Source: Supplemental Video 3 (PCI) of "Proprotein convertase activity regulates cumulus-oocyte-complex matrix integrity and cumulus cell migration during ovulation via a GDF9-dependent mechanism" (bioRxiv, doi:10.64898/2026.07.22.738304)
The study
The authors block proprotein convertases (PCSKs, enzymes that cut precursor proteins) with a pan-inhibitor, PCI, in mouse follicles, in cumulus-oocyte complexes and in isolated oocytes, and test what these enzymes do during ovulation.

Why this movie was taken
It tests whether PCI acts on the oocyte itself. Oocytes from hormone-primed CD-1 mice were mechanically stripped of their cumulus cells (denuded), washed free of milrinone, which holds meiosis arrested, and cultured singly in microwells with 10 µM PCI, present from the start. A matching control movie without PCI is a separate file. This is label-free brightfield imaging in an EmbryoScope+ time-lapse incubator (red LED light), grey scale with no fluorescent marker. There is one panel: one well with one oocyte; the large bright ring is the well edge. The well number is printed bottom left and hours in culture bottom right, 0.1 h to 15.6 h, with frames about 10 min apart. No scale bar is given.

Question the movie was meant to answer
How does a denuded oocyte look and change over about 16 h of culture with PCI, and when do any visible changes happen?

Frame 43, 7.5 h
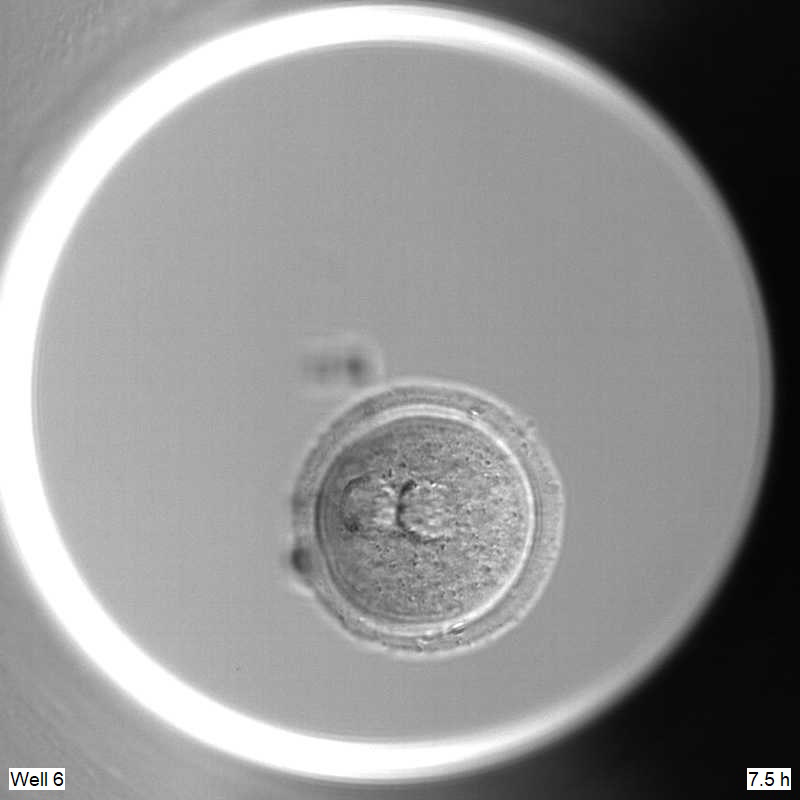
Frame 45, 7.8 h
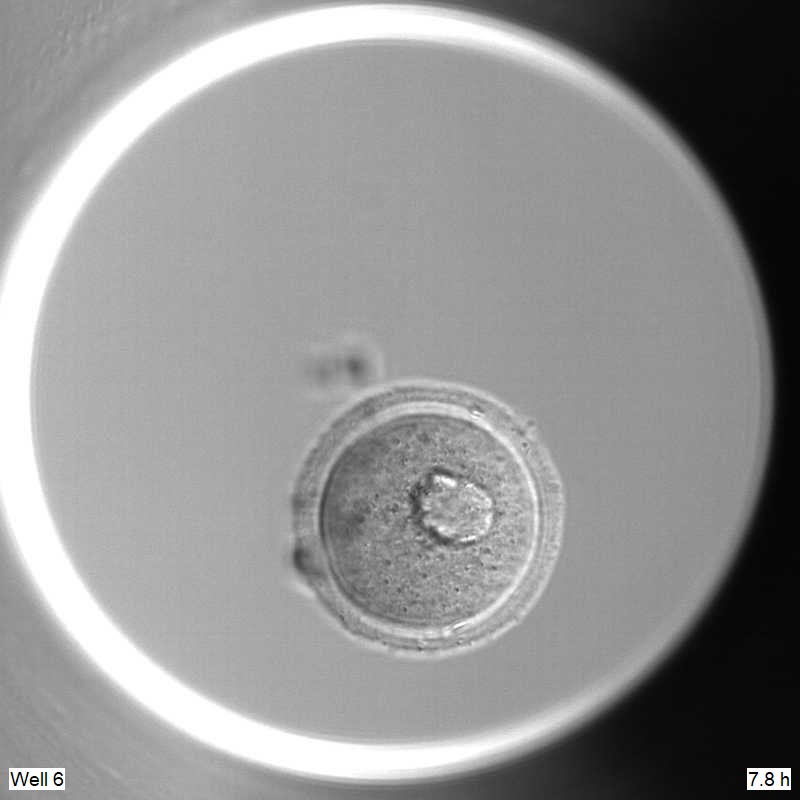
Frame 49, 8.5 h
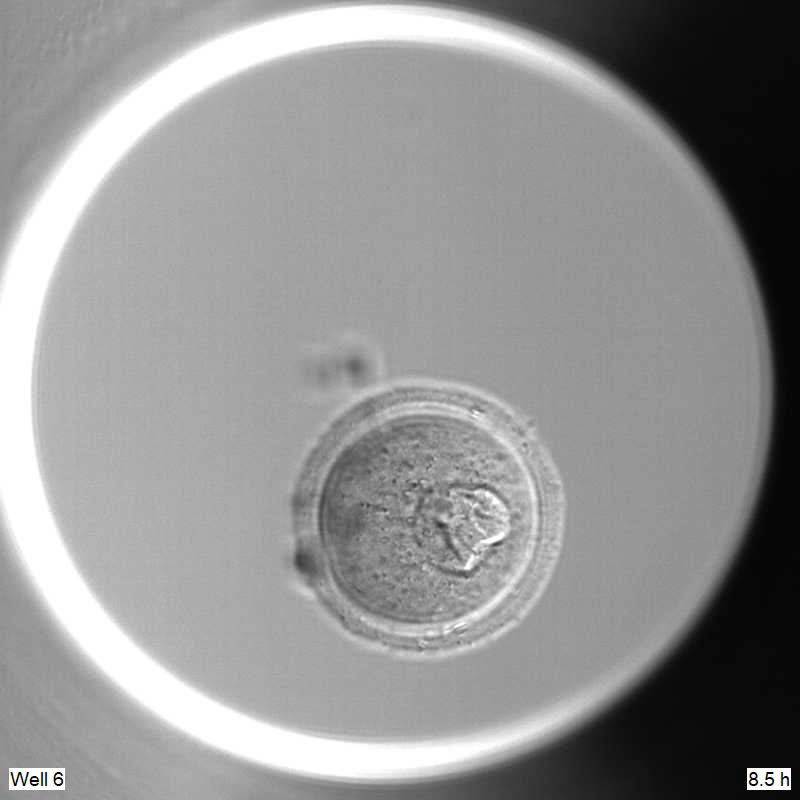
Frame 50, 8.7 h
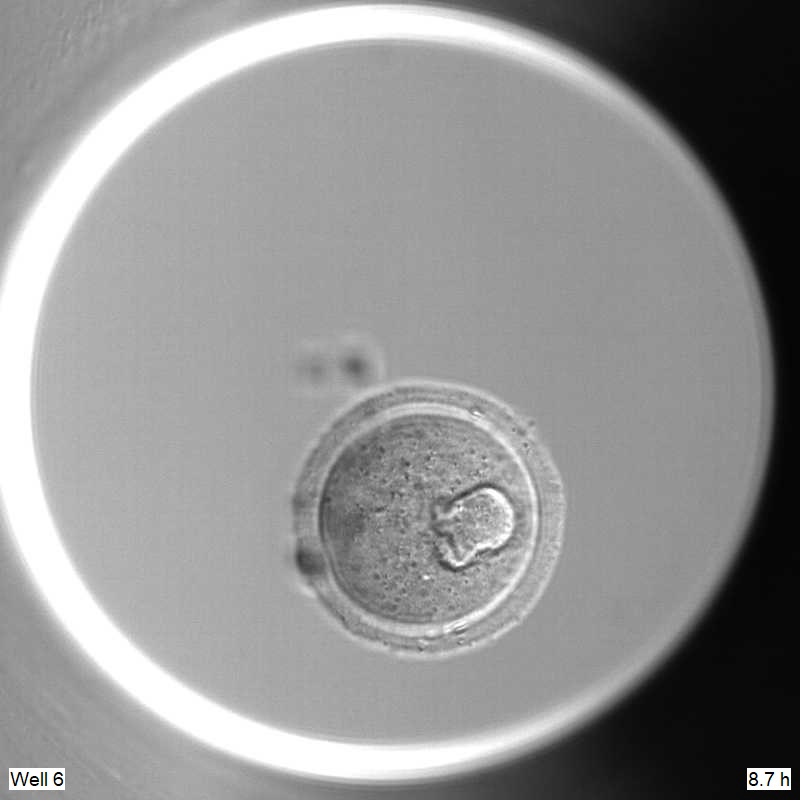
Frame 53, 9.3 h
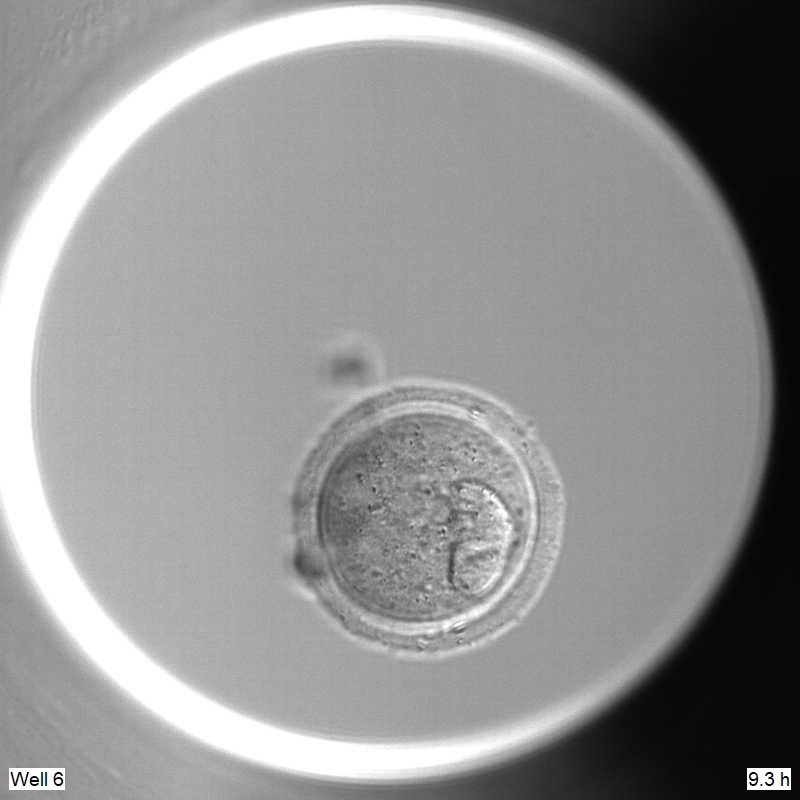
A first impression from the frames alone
The polar body travels across the oocyte's face after extrusion, then stops. The two-lobed structure at 7.5 h lies between the oocyte's centre and the flank with the residue. The single body at 7.8 h lies past the centre, and by 9.8 h it is at the opposite flank and toward one end of it, where it stays to 15.6 h. The residue and zona marks hardly move, so the whole zona did not turn. The polar body may slide under the zona, pushed by its own contractions, or the oocyte may rotate inside its zona once its surface is free. Rotation could also carry the coarse granule cluster into view by about 10.3 h. The notes record the end position but do not explain the travel. If the body slides, its place need not mark the metaphase II spindle, an assumption often made when oocytes are handled.

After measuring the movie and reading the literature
The polar body drifts over the resting egg
In both mouse eggs examined, the small polar body shifted beneath the egg's coat after it was pushed out, and in the one untreated egg, where this could be tested, it moved about 30 to 50 degrees round the edge while the interior beneath it turned only about 5 degrees in the image plane.

When a mouse oocyte completes its first meiotic division it expels a small polar body into the gap under its coat, the zona. The first reader thought this body then crossed the oocyte's face and stopped, and asked whether it slides or the oocyte turns. Three things cannot be tested here: what drives the movement, rotation out of the image plane, and where the spindle is.

The travel is real in 2 of 2 oocytes, but in the PCI movie it is shorter than described. At frames 43-44 two lobes are visible and one vanishes by frame 45: division in progress. The lobe that remains was already at the mid-line, and the oocyte itself shifts right within its zona at that moment. After frame 45 both side edges of the body move right by 25-40 px and it lengthens downward, about 30 degrees on a sphere model (hand reading). Most is done by frames 53-56; then it reshapes in place. Image drift is at most 0.3 px.

The untreated control gives the better test, because much of its travel lies in the image plane. From frame 57 to 89 the body's azimuth goes from about -2 to +50 degrees, with scatter of about 10; its trailing side moves about 30 and it also widens. Over the same frames the granules below turn only 4.5-6 degrees in total, artificially turned images are read back within 1.5 degrees, and the zona does not turn. So in 1 of 2 oocytes the body moves over an interior that does not turn with it in-plane. Whether the cortex flows with it is unknown. Against this, matches across 16 frames are weak, and the body's earlier swing to -21 degrees falls where granules cannot be matched. A first version of the test used a wrong centre and was thrown out.

In the PCI movie the granules show no net in-plane turn (1 degree), but most of a rigid rotation would be out of plane and an injected 5 degree turn read as 2.5, so rotation is not excluded there. PCI is not needed for the travel.

The paper reports timing and spindle quality, not position. Its Sup Fig 3D shows spindles away from polar bodies in handled, fixed eggs; Fig 1L does not. That a polar body does not reliably mark the spindle is established, partly blamed on denudation, and amoeboid second polar bodies are described in human zygotes. What is left as new is one oocyte in which the first polar body's travel is measured against the ooplasm. My literature search was limited.

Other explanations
(1) Whole oocyte rotates inside the zona: about 15% for the control after frame 57 (in-plane turn about 5 degrees against 30-50 for the body; the out-of-plane part is untested); about 35% as a contributor in the PCI movie.
(2) Zona or whole complex turns: under 3%; zona marks hold still.
(3) Appearance only (spreading, flattening, focus, loss of the second lobe): explains most of the frame 43-45 jump and part of the later shift; the body lengthens in the PCI movie and its span widens in the control. Against: both side edges move the same way and the control's trailing side moves about 30 degrees. One of 11 focal planes is shown, so depth is unmeasured. About 25% as the main cause of the PCI shift after frame 45.
(4) Cortex and body move together over a still interior: about 25%, overlapping with the best explanation; untested.
(5) Passive push as the oocyte re-rounds: compatible; the control oocyte is flattened under the body at frames 44-49 and later re-rounds. About 40% as driver; untested.
(6) PCI effect: under 5%; travel occurs in the 1 control without PCI.

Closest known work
Nearest opened: PMC11989818 (passages): time-lapse of human SECOND polar bodies; 120/282 (42.6%) 'amoeboid', moved and changed shape after extrusion. Same: a polar body moving in undisturbed culture. Differs: second body, human zygote, no reference to the ooplasm.
PMC11645447 (passages): human MII spindle angle from the first polar body ranges 0-180 degrees, linked to cytoplasmic maturation and mechanical denudation; it cites Hardarson 2000 and Taylor 2008 (not opened). Same: the body need not mark the spindle. Differs: end-point angles, no movement followed.
PMC12621108 (passages): says human and mammalian studies show the polar body does not reliably predict spindle position.
PMC10239409 (passages): same EmbryoScope+ assay on denuded mouse oocytes; timing and size only in the passages read.
PMC10654508 (passages): mouse midbody stays between egg and first polar body; abscission suggested. Bears on tethering.
PMC9820079, PMC11099657, PMC7760350: seen in search only, not opened.
Left as new: one mouse oocyte in which first polar body travel is measured against the ooplasm.

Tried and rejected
Edge-threshold outline picked fragments and the rim: replaced by gridded hand reading. My first granule-rotation test in the control used a wrong centre (y 430, not about 387), so its sector included static rim and zona; discarded and redone with injected rotations. Low-correlation readings with no real peak, not used but reported: -27 at 0.15 (frames 49-53, left sector), -48.5 at 0.09 (49-57), -17.5 at 0.14 (57-73), 40 at 0.12 (49-51). Circle fitting was unstable. Patch tracking in the PCI movie faded within about 8 frames before and after extrusion, so it cannot settle out-of-plane rotation. Whether rotation carried in the granule cluster seen from 10.3 h was not tested. Searches for live polar body travel found no direct report, but cover only titles and abstracts of openly licensed papers.

